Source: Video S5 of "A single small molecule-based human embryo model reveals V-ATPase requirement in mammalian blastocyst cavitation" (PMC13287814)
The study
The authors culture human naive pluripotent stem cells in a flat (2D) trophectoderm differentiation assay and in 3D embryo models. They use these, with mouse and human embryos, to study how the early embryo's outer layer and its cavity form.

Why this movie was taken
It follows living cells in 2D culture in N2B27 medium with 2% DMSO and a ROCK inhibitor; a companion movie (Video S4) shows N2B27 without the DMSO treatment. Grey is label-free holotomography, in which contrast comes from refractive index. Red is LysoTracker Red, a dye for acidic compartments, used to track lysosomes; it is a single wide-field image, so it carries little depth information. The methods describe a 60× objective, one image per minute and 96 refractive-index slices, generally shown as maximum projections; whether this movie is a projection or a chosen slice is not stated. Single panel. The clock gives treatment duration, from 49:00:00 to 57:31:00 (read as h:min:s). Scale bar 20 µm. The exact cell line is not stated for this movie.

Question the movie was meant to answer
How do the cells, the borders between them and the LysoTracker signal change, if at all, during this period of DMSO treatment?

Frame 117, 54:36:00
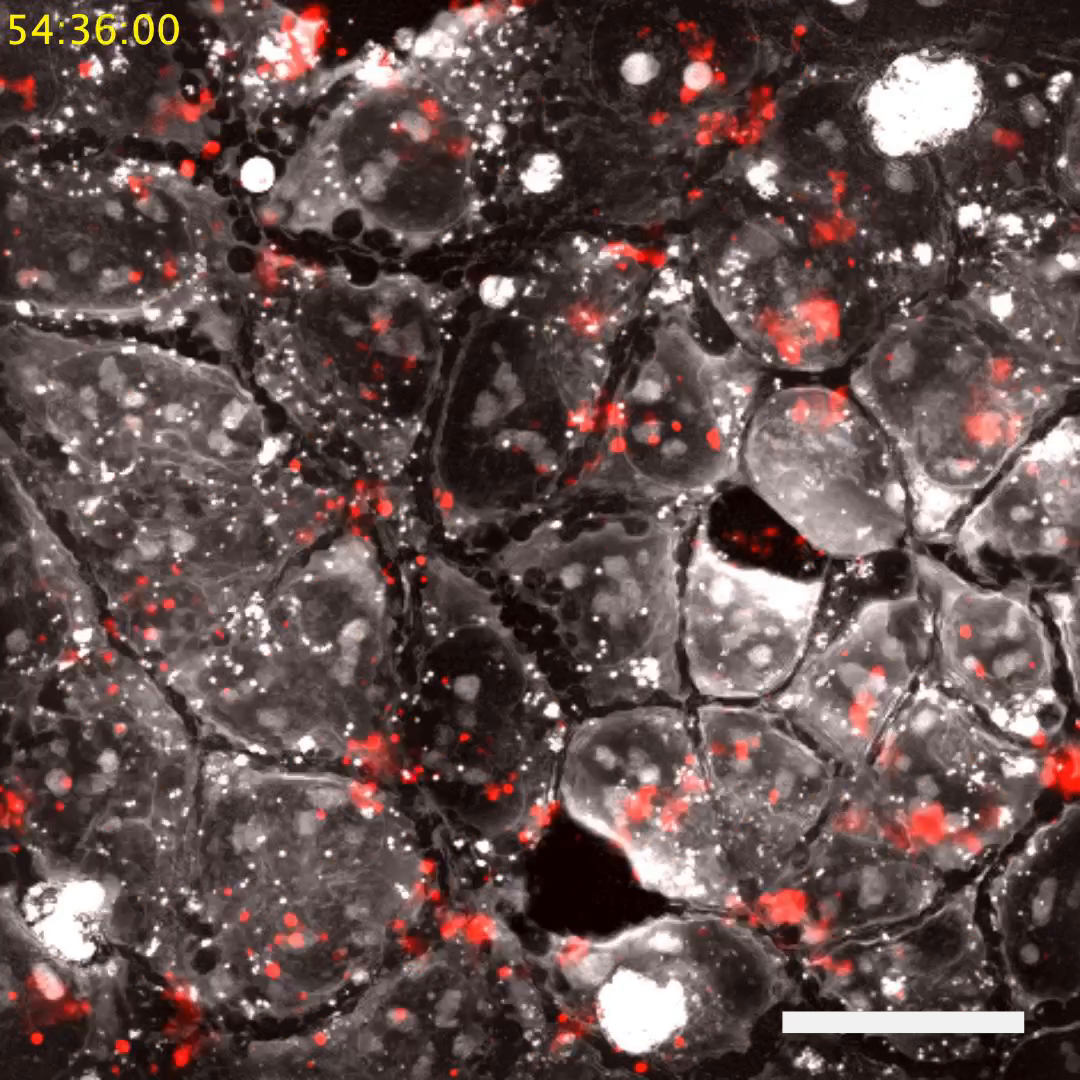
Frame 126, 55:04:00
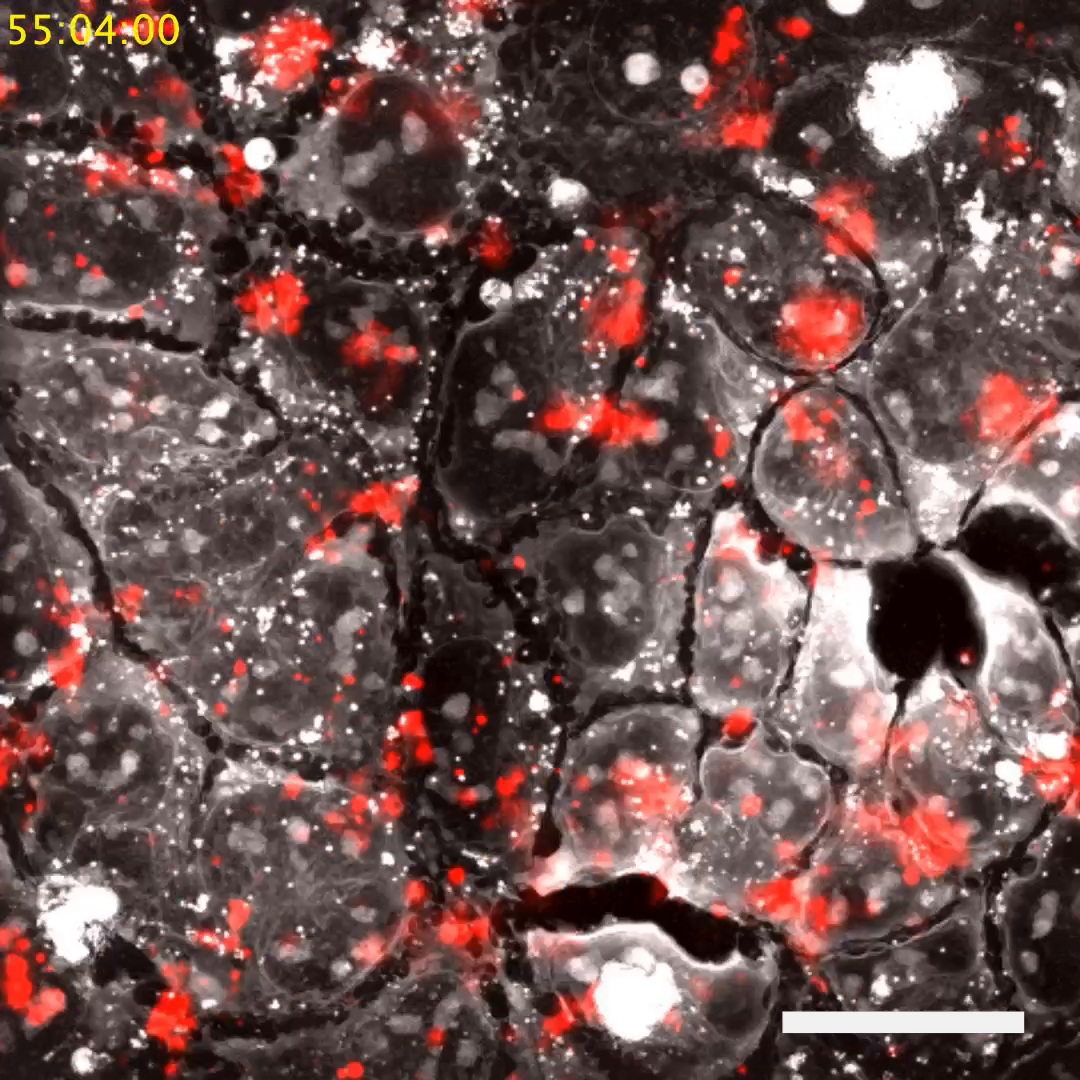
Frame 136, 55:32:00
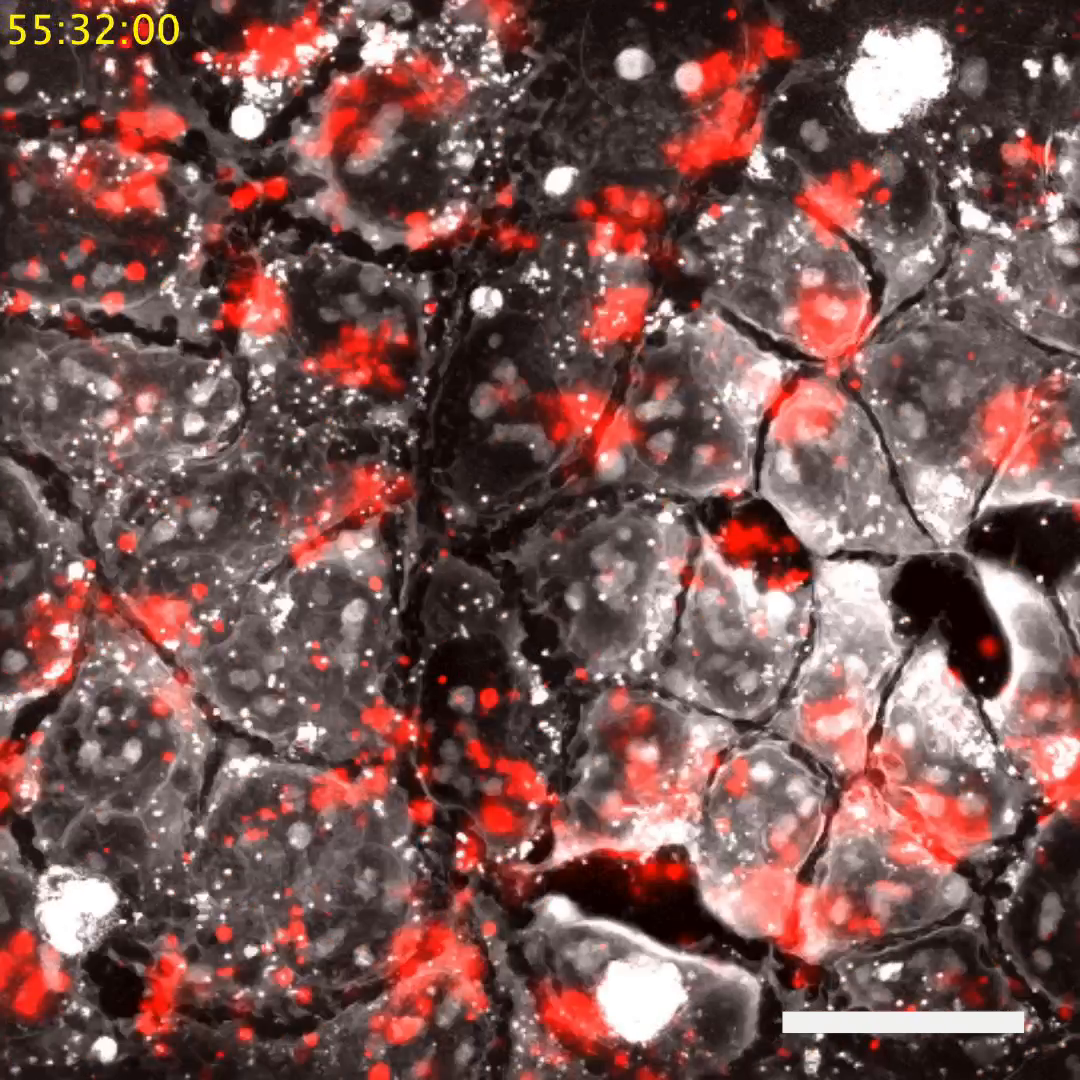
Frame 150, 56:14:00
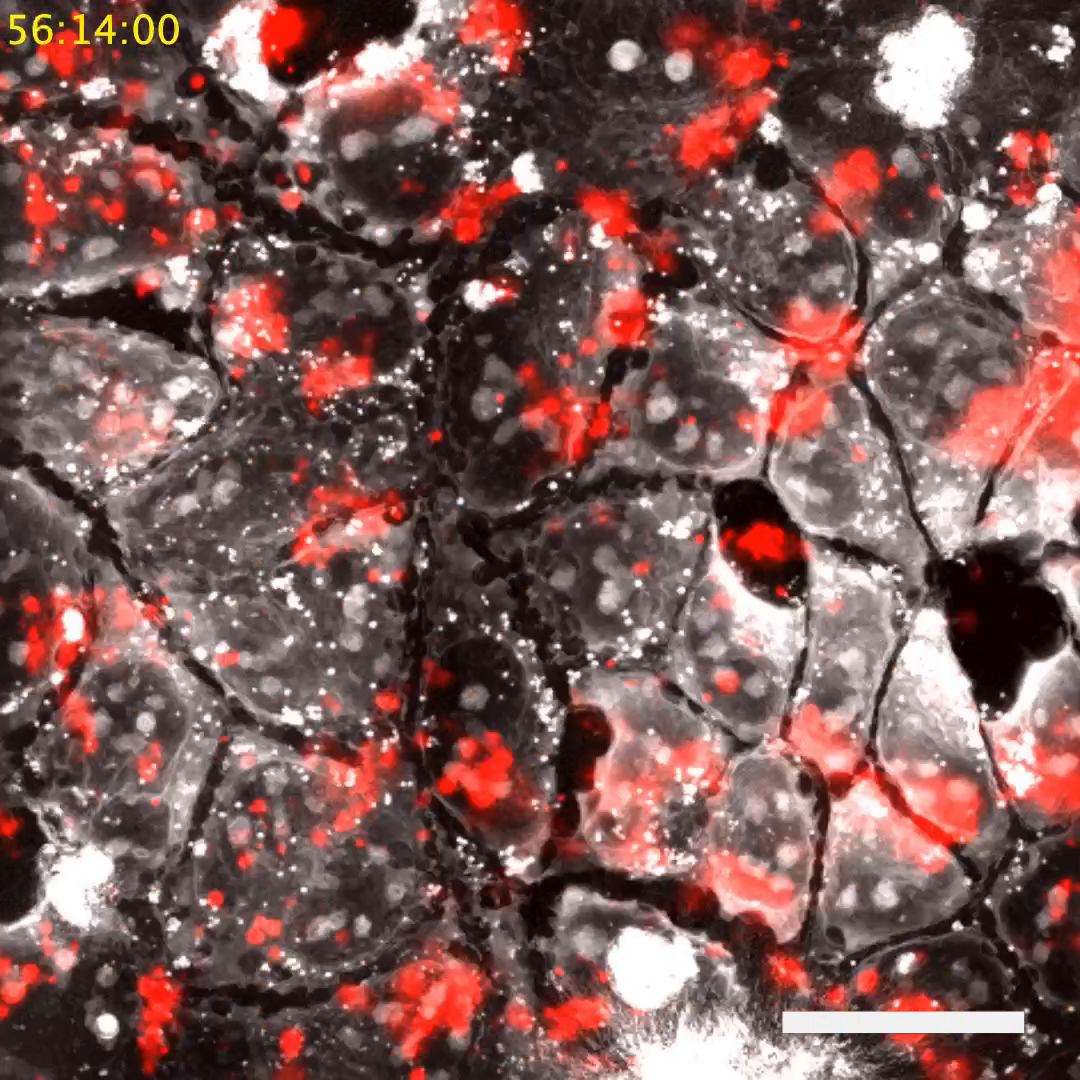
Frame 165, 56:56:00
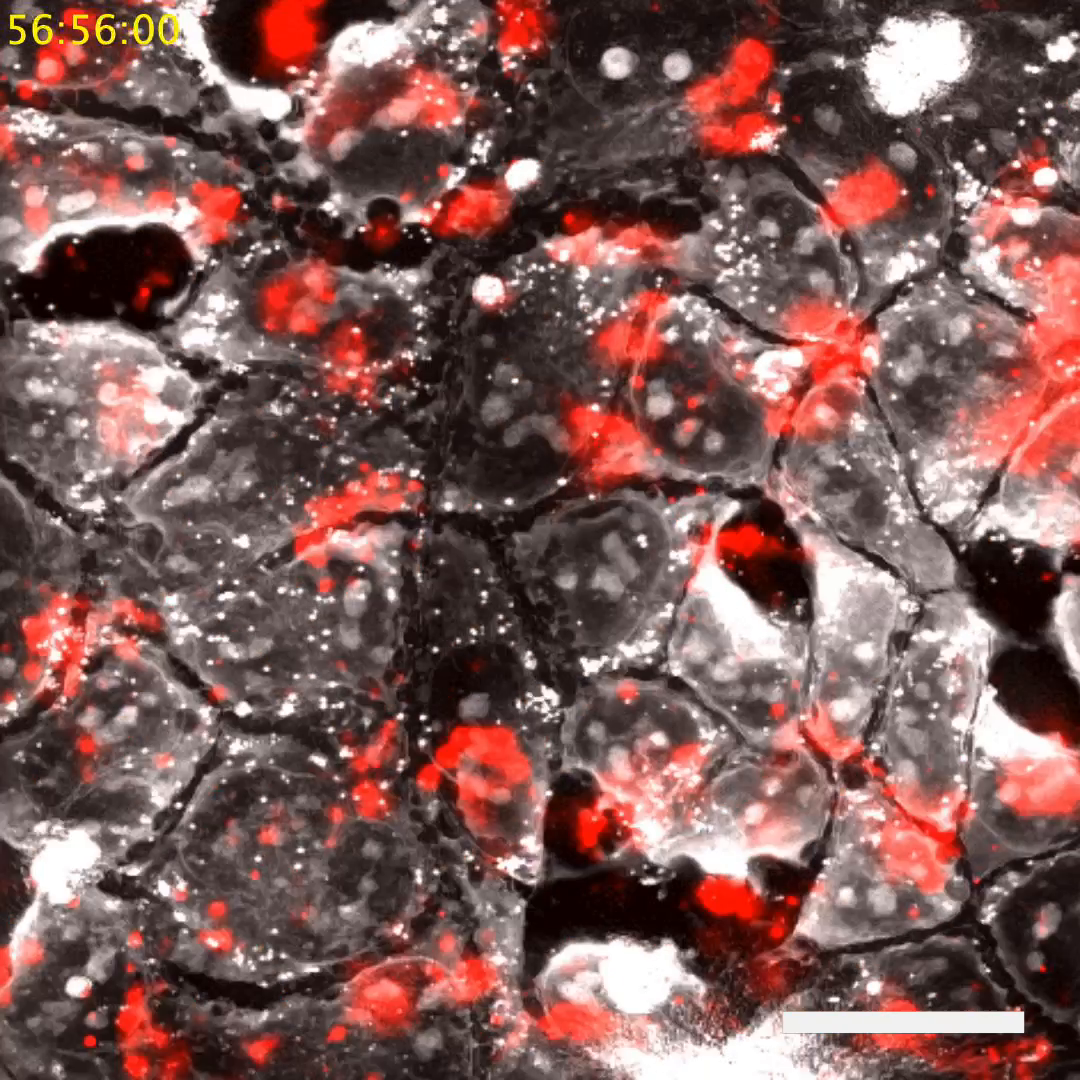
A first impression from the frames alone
LysoTracker bodies lie over fluid pockets where no refractile cytoplasm is visible, repeatedly at the same sites. At 54:01-54:50 several LysoTracker puncta lie over the reopened pocket below the mitotic cell, first scattered along it, then as one central spot with a soft halo at 54:50. Larger clusters overlap the same pocket at 55:32, 56:14, 56:56 and 57:31. The top-edge pocket (about 56:00-56:56) and the lower pocket (round body at 57:31) also carry strong signal, while the large right-hand pocket is nearly free of it. If the unlabelled image is a full projection, cytoplasm above or below should make these pockets look grey, yet they look empty. The acidic bodies could then be inside the fluid, as secreted lysosomes, acidic vesicles or shed fragments. Against this, the dye image is wide-field, the unlabelled image may be a single slice, and coverage inside pockets is no higher than elsewhere overall.

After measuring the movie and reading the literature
Lysosome dye over cavities: probably an overlap effect
Red lysosome-dye spots do appear over some dark fluid pockets, but similar spots also appear over a cell nucleus, where lysosomes cannot be, so the overlap is most likely a flat image of spots at other depths and does not show lysosomes released into the fluid.

As sheets of trophectoderm-like cells begin to cavitate, dark fluid pockets open between them. The first reader saw LysoTracker bodies over some pockets and asked whether acidic bodies had entered the fluid. The test that would decide, the depth of each body, cannot be run: the stack is not supplied and the dye image is one wide-field shot.

The overlay is real. In one pocket red covers at least 10% of the area at 22 of 29 time points, with puncta about 1 um wide at frame 114. Of six pocket sites, two carry strong red late (0.30, 0.41), two moderate and two almost none (0.027, 0.023). Chance placement explains this about as well: it was beaten at the 5% level at only 2 of 29 time points.

The overlay does not place the bodies in the fluid. Over one nucleus, red bodies of similar brightness appear at 6 of 31 time points, and the grey beneath stays as dark as elsewhere (16-24 vs 17-20). At two further time points, with few red pixels, the grey was higher, and a second nucleus gave mixed values. Still, lysosomes at another depth can lie over near-black areas in this movie, so darkness is not evidence of empty space above and below. In the main pocket, red lay over the dense cell before the pocket opened and remains when it closes.

The display favours pockets: red and grey add and clip, hiding red over bright neighbouring cells. Red also jumps field-wide near 55 h.

The supplement shows this field as top and bottom stacks. Pockets are smaller on top and some are largely covered; in Video S6, 17-49% of basal pocket pixels have apical material. Against a roof, most do not, and the centre of the main pocket is dark in both stacks. In the panel that matches frame 148 by eye, that pocket lacks the red seen in the movie, so a mismatch between channels is also possible; I did not measure registration.

The paper already links lysosomes to microlumen areas and, from electron microscopy, suggests vacuole exocytosis into them; vesicle secretion into the mouse cavity is published (PMC6912163). Luminal release is plausible and already proposed; this movie adds no test of it. The best remaining case is a pair of round bodies in one lower pocket at frames 174-177.

Seen: overlap, nuclear control, clipping, partial roofing. Untested: depth and release. Projection overlap is about 70% likely, luminal bodies about 15%, channel mismatch about 15%.

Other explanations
A. Bodies truly in the fluid (released lysosomes, acidic vesicles, shed fragments): about 15%. For: the paper's TEM finds polygranules and membrane remnants in microlumens; in one lower pocket, at 2 distinct time points (frames 174, 177), round red bodies lie in the dark, one beside a thin refractile strand and a curved sheet, which may be a fragment or bleb. Against: nuclear control; 2 of 6 pocket sites nearly free of red; a released lysosome should lose acidity in neutral fluid unless still enclosed (established knowledge; pocket pH is unmeasured).
B. Lateral or temporal mismatch of red and grey, at least late: about 15%. For: the bottom panel of Fig. S10f labelled 55 h matches movie frame 148 (about 56:07) by pocket shapes, yet shows pocket A free of red, with clusters in neighbouring cells, where the movie has a strong cluster. Against: one panel, matched by eye at low resolution, with contrast-processed red; at frame 85 the red sits properly on both sides of the mitotic plate. Registration was not measured.
C. Noise, compression or repeated frames as the source of the spots: under 1%; peaks are near saturation and recur at many distinct time points.

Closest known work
PMC13287814 (source, opened): same cells and movie; lysosomes near microlumens, and exocytosis of vacuoles suggested from TEM. Left as new here: nothing established, only unresolved LysoTracker overlap with pockets.
PMC6912163 (opened, passages): mouse E3.0 embryos secrete actin-coated cytoplasmic vesicles into intercellular space in about 60 s at lumen onset. Same: vesicle release into the nascent cavity. Differs: mouse, release events resolved in time, no acidic bodies in the passages read.
PMC6331601 (search abstract only, not opened): extracellular vesicles in human blastocoel fluid. Differs: sampled fluid, no lysosome dye in the abstract.

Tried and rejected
Random placement: 5% or less at only 2 of 29 time points, so no general enrichment. Red vs pocket area: weak late correlation, uninterpretable because of clipping. First pocket mask assumed the wrong blending; the mask in a check treats the overlay as additive and is the one used. Second nucleus (upper left): red overlaps it visibly, but the fixed circle leaves it late and several time points show higher grey under red (for example 43 vs 29 at frame 121, 60 vs 32 at 136), so it neither confirms nor refutes the first nucleus cleanly. FWHM at frames 174-177 is from merged or clipped peaks and is not used. Figure and movie cluster positions, compared by eye, gave no consistent offset.

